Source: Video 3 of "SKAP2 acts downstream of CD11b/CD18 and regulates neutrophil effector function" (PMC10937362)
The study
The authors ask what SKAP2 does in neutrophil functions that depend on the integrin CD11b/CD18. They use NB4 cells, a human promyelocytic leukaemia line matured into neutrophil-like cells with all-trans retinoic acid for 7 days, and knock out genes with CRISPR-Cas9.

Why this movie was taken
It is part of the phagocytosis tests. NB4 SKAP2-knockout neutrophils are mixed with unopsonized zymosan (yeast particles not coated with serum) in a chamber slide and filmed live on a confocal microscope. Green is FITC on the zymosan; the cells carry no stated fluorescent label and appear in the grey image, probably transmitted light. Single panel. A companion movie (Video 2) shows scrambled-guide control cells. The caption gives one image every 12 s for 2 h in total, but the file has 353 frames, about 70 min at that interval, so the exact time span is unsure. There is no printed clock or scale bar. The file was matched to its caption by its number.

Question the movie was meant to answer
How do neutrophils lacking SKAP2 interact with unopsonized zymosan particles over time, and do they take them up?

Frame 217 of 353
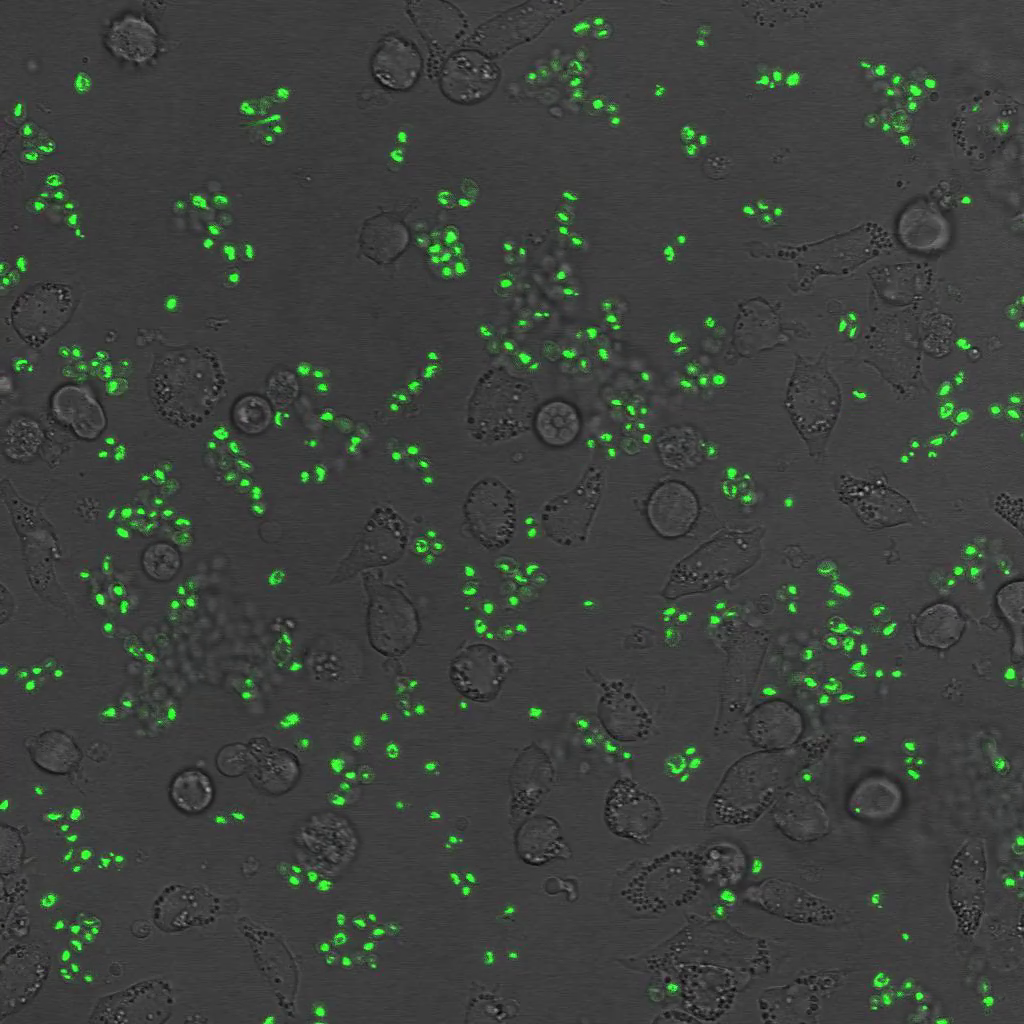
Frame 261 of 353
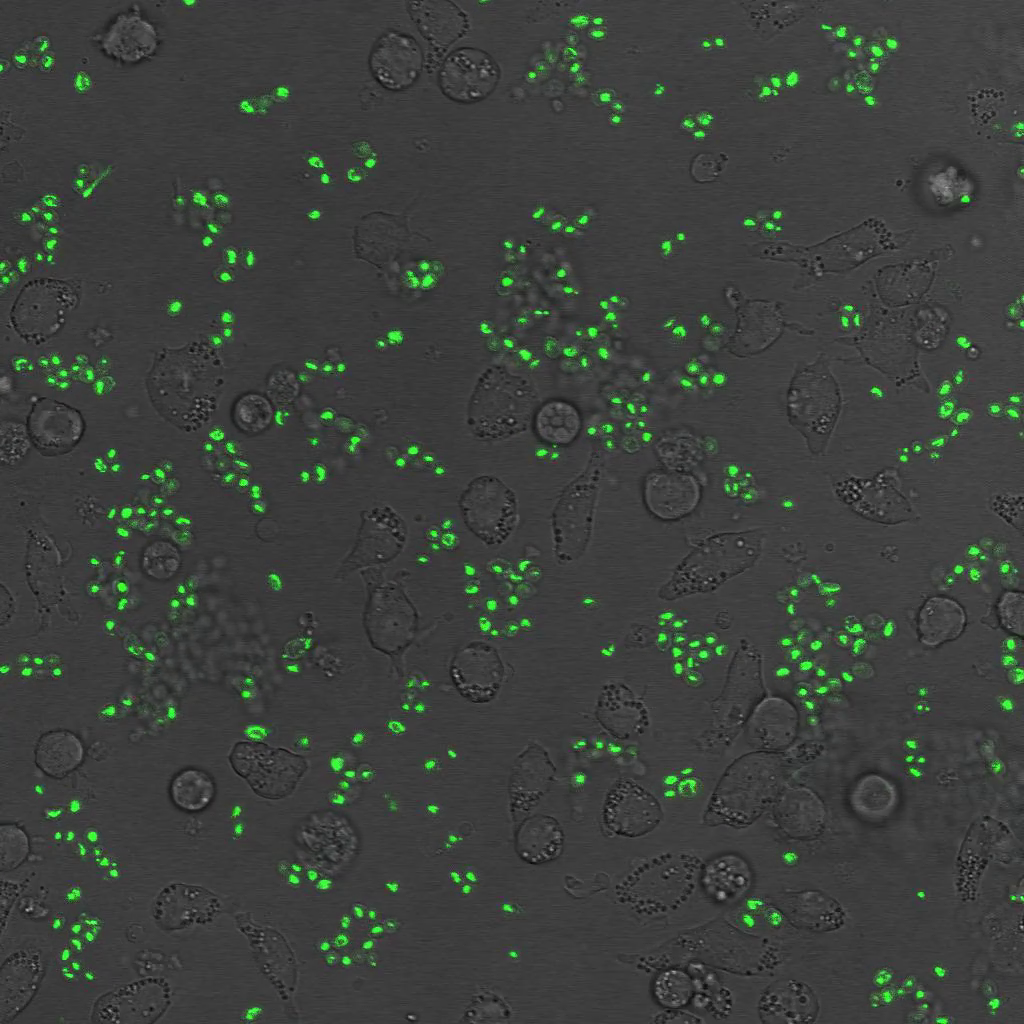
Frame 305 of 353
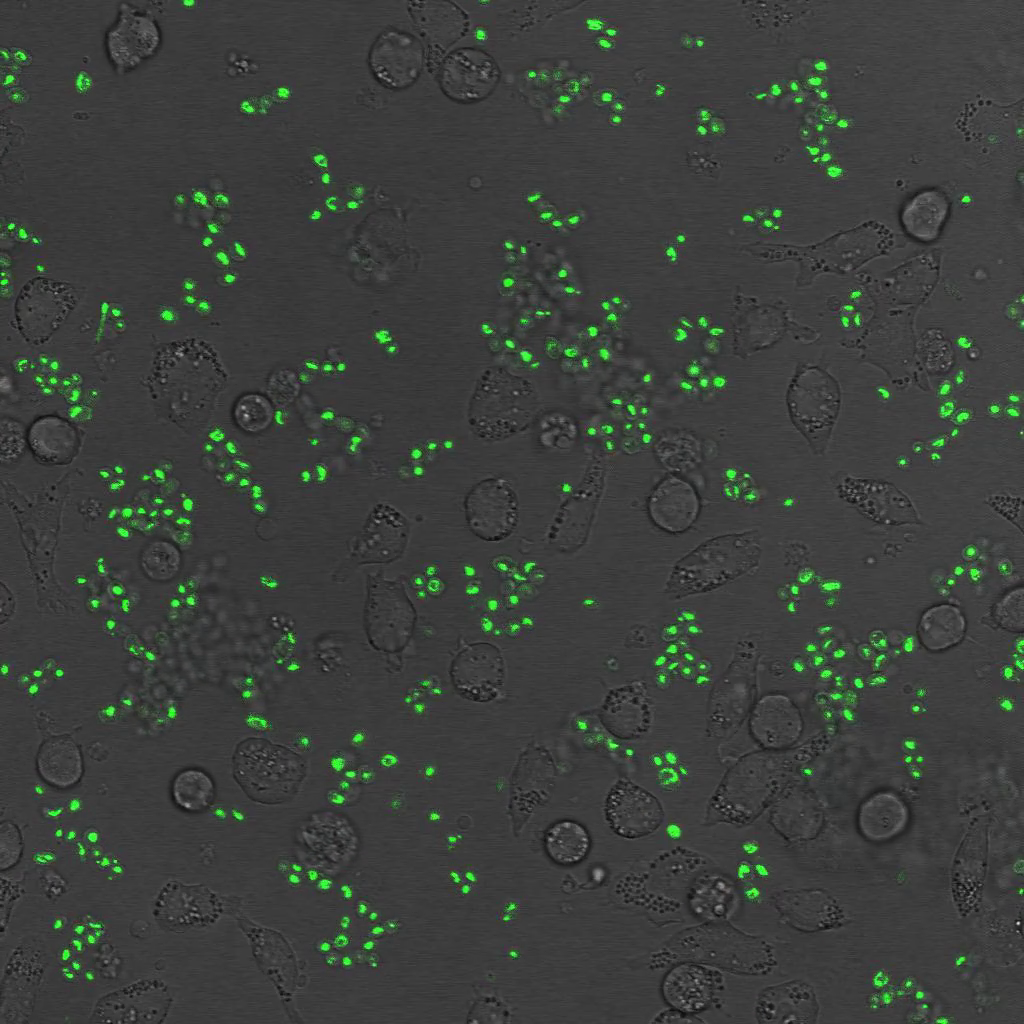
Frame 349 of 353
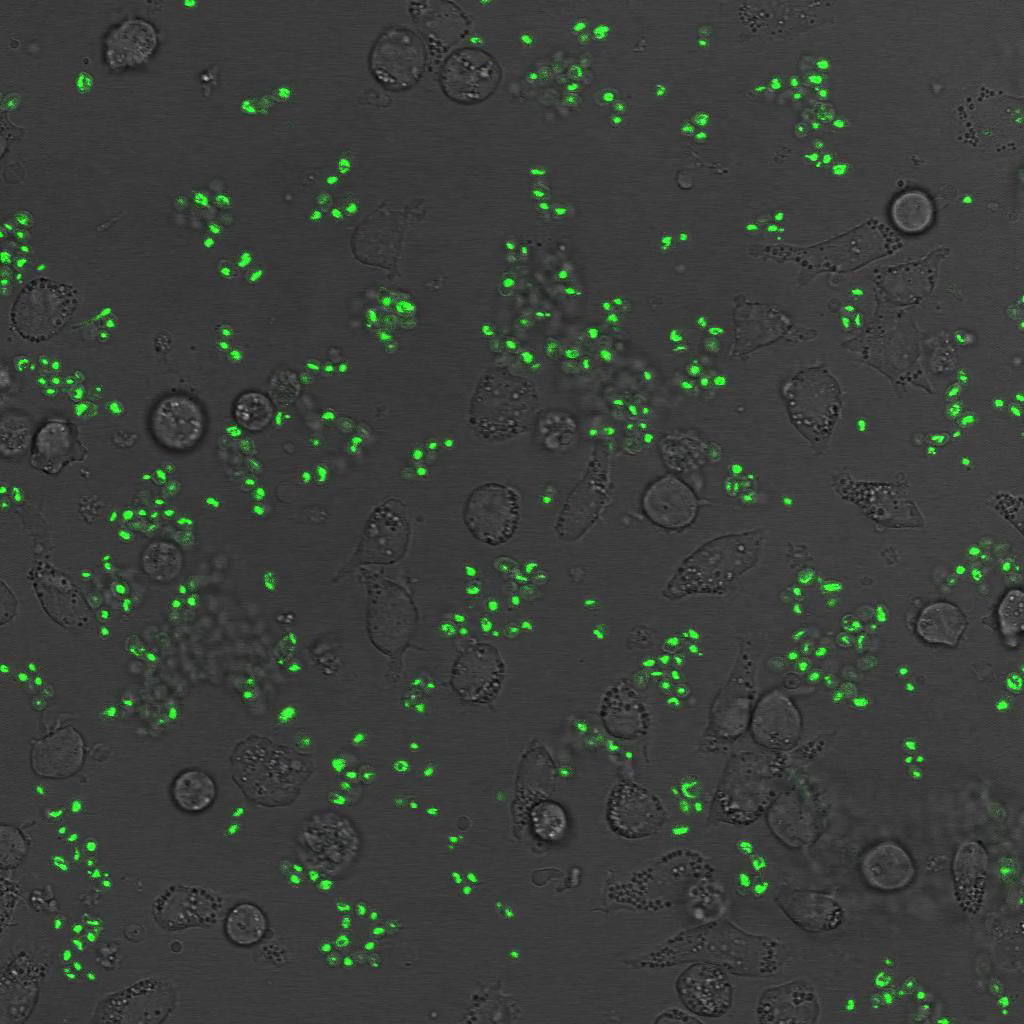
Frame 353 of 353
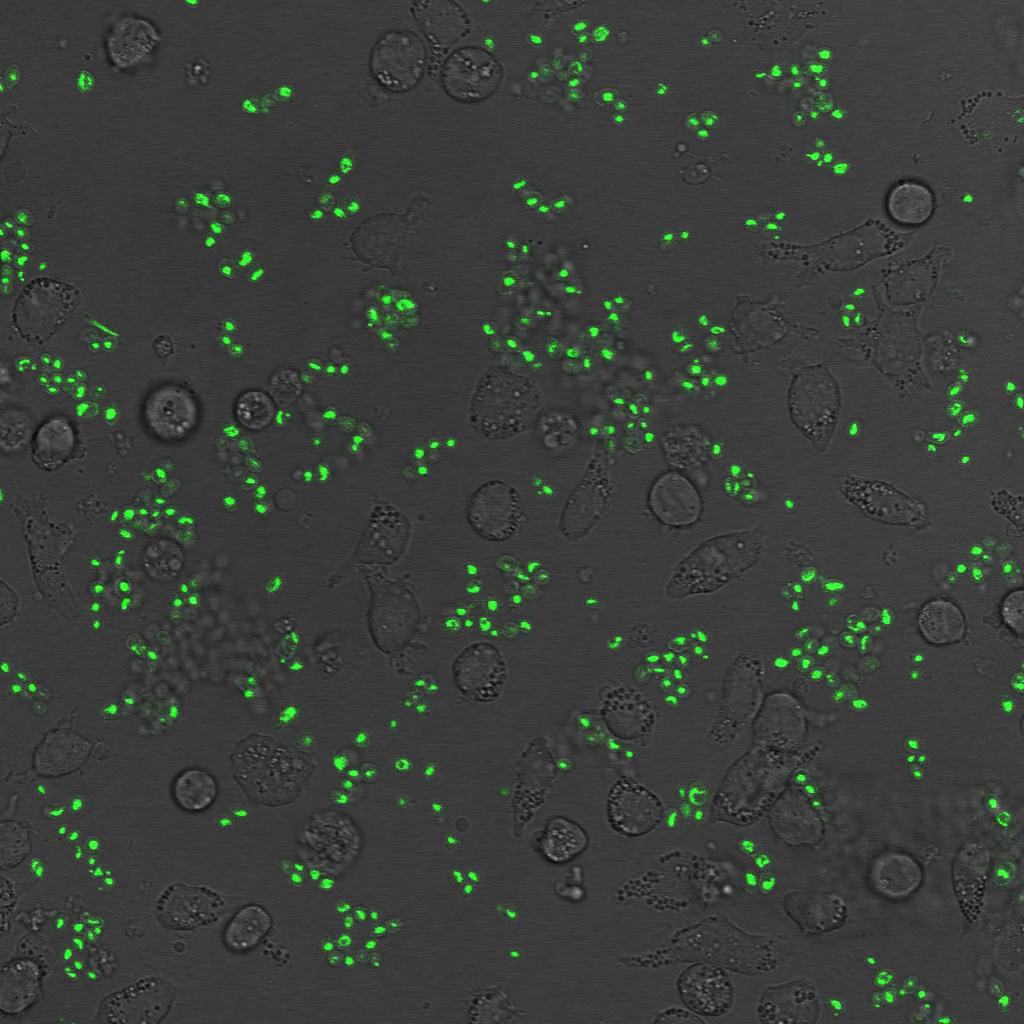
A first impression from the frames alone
A cell draws a whole yeast cluster to its margin, takes it out of focus, then is found apart from a bright cluster about 12 min later. Seen: the cluster swings from the cell's side to its lower margin and dims to a few ring-like bodies. By frame 322 a bright cluster of similar size lies just beneath a flat, separate cell. Inference: this may be abortive phagocytosis, with receptors and traction sufficient to grip but no cup closure, so the load is released. That would put the knockout defect at holding or sealing, not only at recognition. Passive tumbling of the cluster out of the focal plane is a real alternative.

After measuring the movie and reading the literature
Knockout neutrophil handles a yeast clump, then leaves it
In one tracked case, a neutrophil-like cell lacking SKAP2 kept a clump of yeast particles against its edge, often out of focus, for roughly 11 to 19 minutes and then lay apart from it with no particle visible inside; one control cell also moved a clump and left it.

What could not be tested comes first. There is no z-stack and no membrane or actin label, so a phagocytic cup, its failure, and active pulling are all inferences. Everything below rests on one knockout cell with one cluster, and one related control episode.

The first reader's observation holds. The cluster drifted in early, then sat beside the cell near (445,254) from frame 105 to about 256. At 257-258 a process bridges cell and cluster, and by 266 the in-focus particles lie about 67 px away at the lower cell margin. For 57 frames the cluster stays there, largely out of focus: green falls to 20 px or less at 285-290 and 305-314, while blurred refractile bodies persist in the frames viewed. At 315 it reappears below the cell and from 324 it rests near (392,304). Neighbouring particles keep their brightness, so stage defocus does not explain it. It is the same cluster.

The meaning is less certain. Handling by the cell is the best reading, about 70%. Against it, processes already lay beside the cluster at 111 and 212-254 without moving it, the separated cluster dims again at 323, and another knockout clump tilts beside a cell without clear handling. Green area is about 80% of its start at 318-322 and as low as 61% later, with fewer peaks; defocus, overlap and box choice could explain this, so partial uptake is neither shown nor excluded. No particle is visible inside the cell in that plane. Veil-like edges at 307-314 hint at a cup but show no complete one.

The control counts against a knockout-specific reading. A scrambled-guide cell moves a larger clump at frames 103-116 and leaves it without visible uptake, though a cell in the same area later seems to contain particles. Clump size may be the limit; larger bacterial aggregates are less often phagocytosed. My dim-and-return search gave 39 and 37 hits and cannot give rates; only 4 knockout hits and two control regions were viewed.

The source paper already reports binding without ingestion, with bound particles in Figure 3B and Supplementary Figure 3A, B. Capture and lifting by macrophage processes are known, and neutrophils push zymosan before eating it. What is left is the time course of one hold-and-leave event. Locating the defect at cup closure would need scoring per contact, singles and clumps apart, in both genotypes.

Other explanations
1) Passive tumbling or convection with adhesion to the cell edge: about 18%. For: clumps float and drift early; out-of-plane dip at 323; another knockout clump (x656,y640, frames 268-290) tilts and rotates beside a cell without clear handling. Against: mean small-particle drift after frame 121 is at most about 0.25 px/frame; 57 frames at one margin. 2) A different cluster drifting in: about 2%; continuity of refractile bodies and reappearance at the same margin speak against it. 3) Stage focus drift or display artefact: about 2%; neighbours unaffected, though whole-field green fell about 7%. 4) Partial uptake with particles kept: about 10%; lower green area and fewer peaks are for it, no particle visible in the cell is against it. 5) Size-limited failure of any small phagocyte facing a clump about its own size (compatible with the best explanation): about 45%; 1 control episode is for it. 6) Full internalization then expulsion: under 3%; bodies overlap the cell outline at 306-311 but lie mostly outside it.

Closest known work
Nearest: PMC10937362 (source, passages and figures opened): same cells and target, bound but not ingested. Left as new: only the time course of one hold-and-leave event. PMC3791455 (passages opened): macrophage filopodia hold surface-bound E. coli and a lamellipodium lifts it; different cell and target, and uptake follows; it cites filopodia as tentacles that pull targets in (Kress 2007, not opened). PMC3029235 (passages opened): human neutrophils push single zymosan particles outward about 1 um before ingesting them in about 167 s; uptake succeeds. PMC7568703 (passages opened): larger bacterial aggregates are less likely to be phagocytosed by PMNs; same size limit idea, bacteria not zymosan. PMC3430864 (search abstract only): Candida expulsion and partial engulfment of hyphae in macrophages. PMC9552961 (search abstract only): HL-60 RIAM/VASP/vinculin knockouts with abolished phagocytosis. PMC7291270 and PMC3809565: word searches only, no match.

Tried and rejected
Different-cluster identity and focus drift: rejected. Partial uptake by count: undecidable from one plane; the numbers fall. Cell pulling the cluster in from afar (frames 41-89): not supported; loose clumps visibly travel the same way, but the mean small-particle drift (up to about 0.5 px/frame) is much slower than the cluster (about 3 px/frame leftward), so passive drift was not confirmed by that measurement. Automated dim-and-return search: 39 hits in knockout, 37 in control, too unspecific for a rate. Knockout hits viewed: 4 of 39: no. 33 is this event; no. 17 is this cluster drifting in; no. 35 is a tilting clump, ambiguous; no. 11 is loose particles rearranging. Control: two regions viewed: x315,y304 has the move-and-leave episode, and later (frames 310-335) a cell there with green bodies apparently inside; x850,y80 shows clumps shifting beside a round cell, no clear handling. Remaining hits unviewed.

